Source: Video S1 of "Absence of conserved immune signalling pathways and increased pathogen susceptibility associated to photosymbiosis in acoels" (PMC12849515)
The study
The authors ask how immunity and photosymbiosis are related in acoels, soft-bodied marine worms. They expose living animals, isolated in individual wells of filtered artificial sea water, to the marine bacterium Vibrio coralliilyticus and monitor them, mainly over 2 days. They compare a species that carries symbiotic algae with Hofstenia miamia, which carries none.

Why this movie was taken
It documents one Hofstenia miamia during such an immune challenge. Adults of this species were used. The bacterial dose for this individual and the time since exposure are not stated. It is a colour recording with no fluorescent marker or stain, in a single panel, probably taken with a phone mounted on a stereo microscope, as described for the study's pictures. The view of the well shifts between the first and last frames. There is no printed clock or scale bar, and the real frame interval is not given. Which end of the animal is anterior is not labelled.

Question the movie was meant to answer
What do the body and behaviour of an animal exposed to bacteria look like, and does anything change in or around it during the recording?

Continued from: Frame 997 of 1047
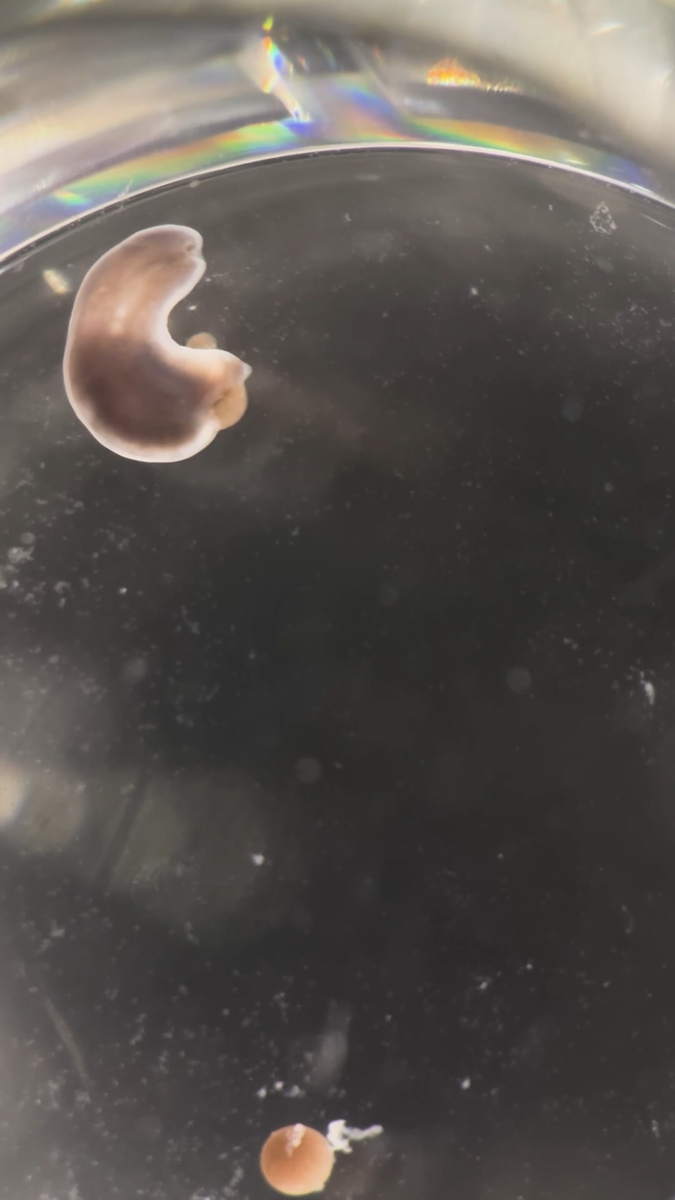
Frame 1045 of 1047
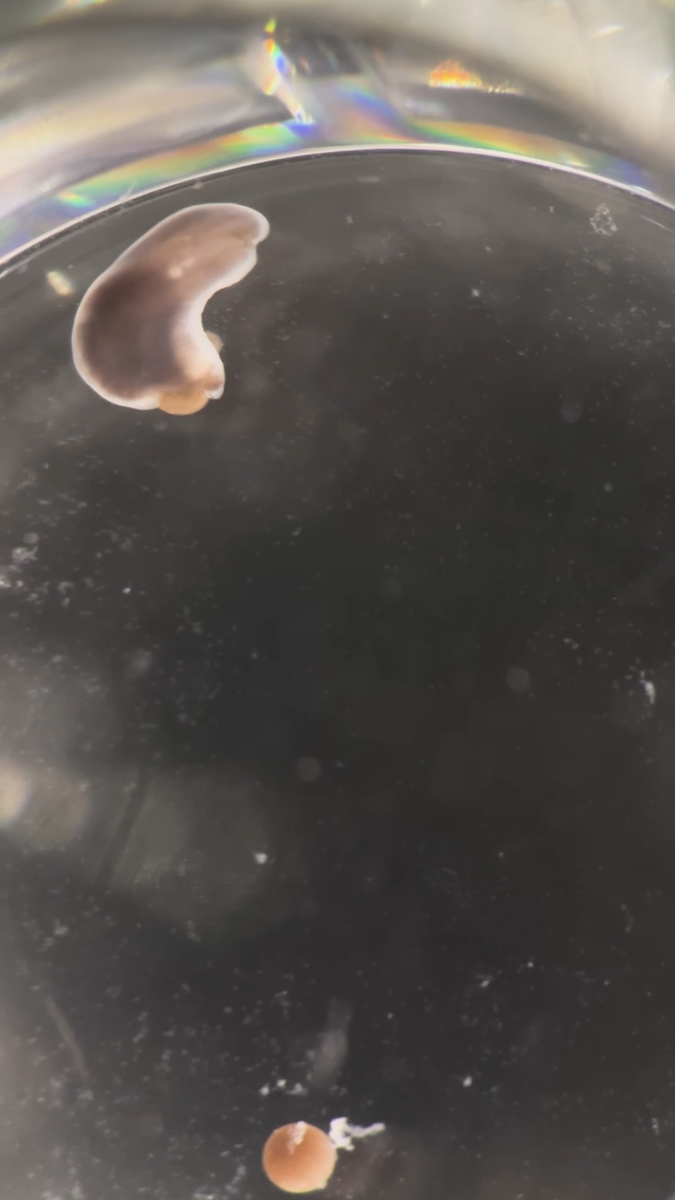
The worm eases out of its tight C and moves on along the wall. Measured against the floor specks, its front advances by about a quarter of a body length as the bowed rear is drawn forward. The tail swings about half as far, opening the bend from nearly a U to roughly a right angle. Longitudinal muscle on the concave flank is probably relaxing while ventral cilia sustain the glide.

The cleft shallows, then deepens again just behind the tip on the concave side. It follows the body's posture, so a mouth and a bending crease both remain possible. The white spots behind it persist, which keeps the anterior reading firm.

The rear now uncovers the floor where the front had covered the small fleck, and the fleck is no longer there. It was swallowed, stuck to the body or moved underneath; none of these was seen.

The flank slides partly over the lump, which stays nearly put. The bulge keeps its distance from the tail knob through the swing, so it is firmly held, but its origin stays unresolved.

The worm therefore ends this recording mobile and coordinated, with a continuous visible margin and no tissue seen tearing away in this stretch. That argues against gross collapse, but without an unexposed comparison it cannot show whether infection took hold.

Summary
This acoel moves with body-wall muscle and, probably, ventral cilia, and its defence rests on the epidermis, secretions and internal innate responses. No frame interval is given, so times are frame numbers.

From frame 1 to about 343, the worm uncurls, squeezes nearly on the spot and then lengthens. Waists form and the dark internal mass shifts, as if circular muscle displaces soft contents. From about 380 it glides forward, slows near 409 and then steers. Between about 403 and 997 it makes successive bends to one side, reaches and leaves the wall, crosses open floor and loops back. It eases out of that bend by 1045. A cleft at the front, with a pale streak ending in white spots behind it, fits the mouth and male organs of an adult [PMC13004597] and supports that end as anterior.

A loose tan lump emerges from beneath the front at about 213–223. It drifts around the front and back along the flank, partly across open water, and comes to rest by about 481 beside a floor fragment. A small tan fleck is left behind at the tail at 593–603; the front covers it at about 845, and it is gone when that floor is uncovered by 1041. A rounded bulge stays at the tail. Two fragments near the wall were there from frame 1.

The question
The movie answers the question partly. The exposed worm stays mobile and coordinated (frames 496–1045), and its visible margin stays continuous, apart from the unresolved tail bulge. Its shape changes through squeezing (211, 394) and turning (703, 760, 1045). Around it, the lump appears and is displaced (213–481), and the small fleck is left behind and later removed (593–1041). Both came from under the worm onto floor that had been bare, but their release was hidden. The distant round objects enter view as the field shifts (388–394, 709), so they are not new events. No egg release or breakdown of the body is seen.

Without the dose, time since exposure or an unexposed control, neither behaviour, bulge nor loose material can be attributed to *Vibrio*. The movie argues against gross collapse here, but cannot show resistance, infection or recovery.

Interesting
1. The tan tail bulge follows the tail throughout and is smooth and rounded at frame 1045. It could be a stuck egg or pellet, everted tissue or an outgrowth. The fleck that comes free at its edge (593–603) is about the size of the earlier waist bump, so it may be that bump or a piece of the bulge. Attachment is fairly certain; identity is not. Close imaging, sectioning with nuclear and muscle stains, and follow-up over days would distinguish these.

2. Round tan bodies differ in size: the lump is about a tenth of a body length, the first sphere (394) about an eighth, and the object with white material (760) about 1.6 times as wide as that sphere. They may be eggs, expelled contents or tissue balls; the white material could be mucus or a torn envelope. This species squeezes eggs forward and lays them through the mouth, probably gluing them down [PMC13004597]. That suits the fixed sphere better than the drifting lump. Nuclear staining, culturing for development and comparing exposed with control wells would test this.

3. The worm turns to the same side through roughly 500 degrees (403–997). The wall may guide part of this, but open-floor turns suggest a steering bias, perhaps from uneven muscle tone or the tail bulge. The direction is clear, the cause a guess. Tracking many exposed and control worms in wide arenas would test it.

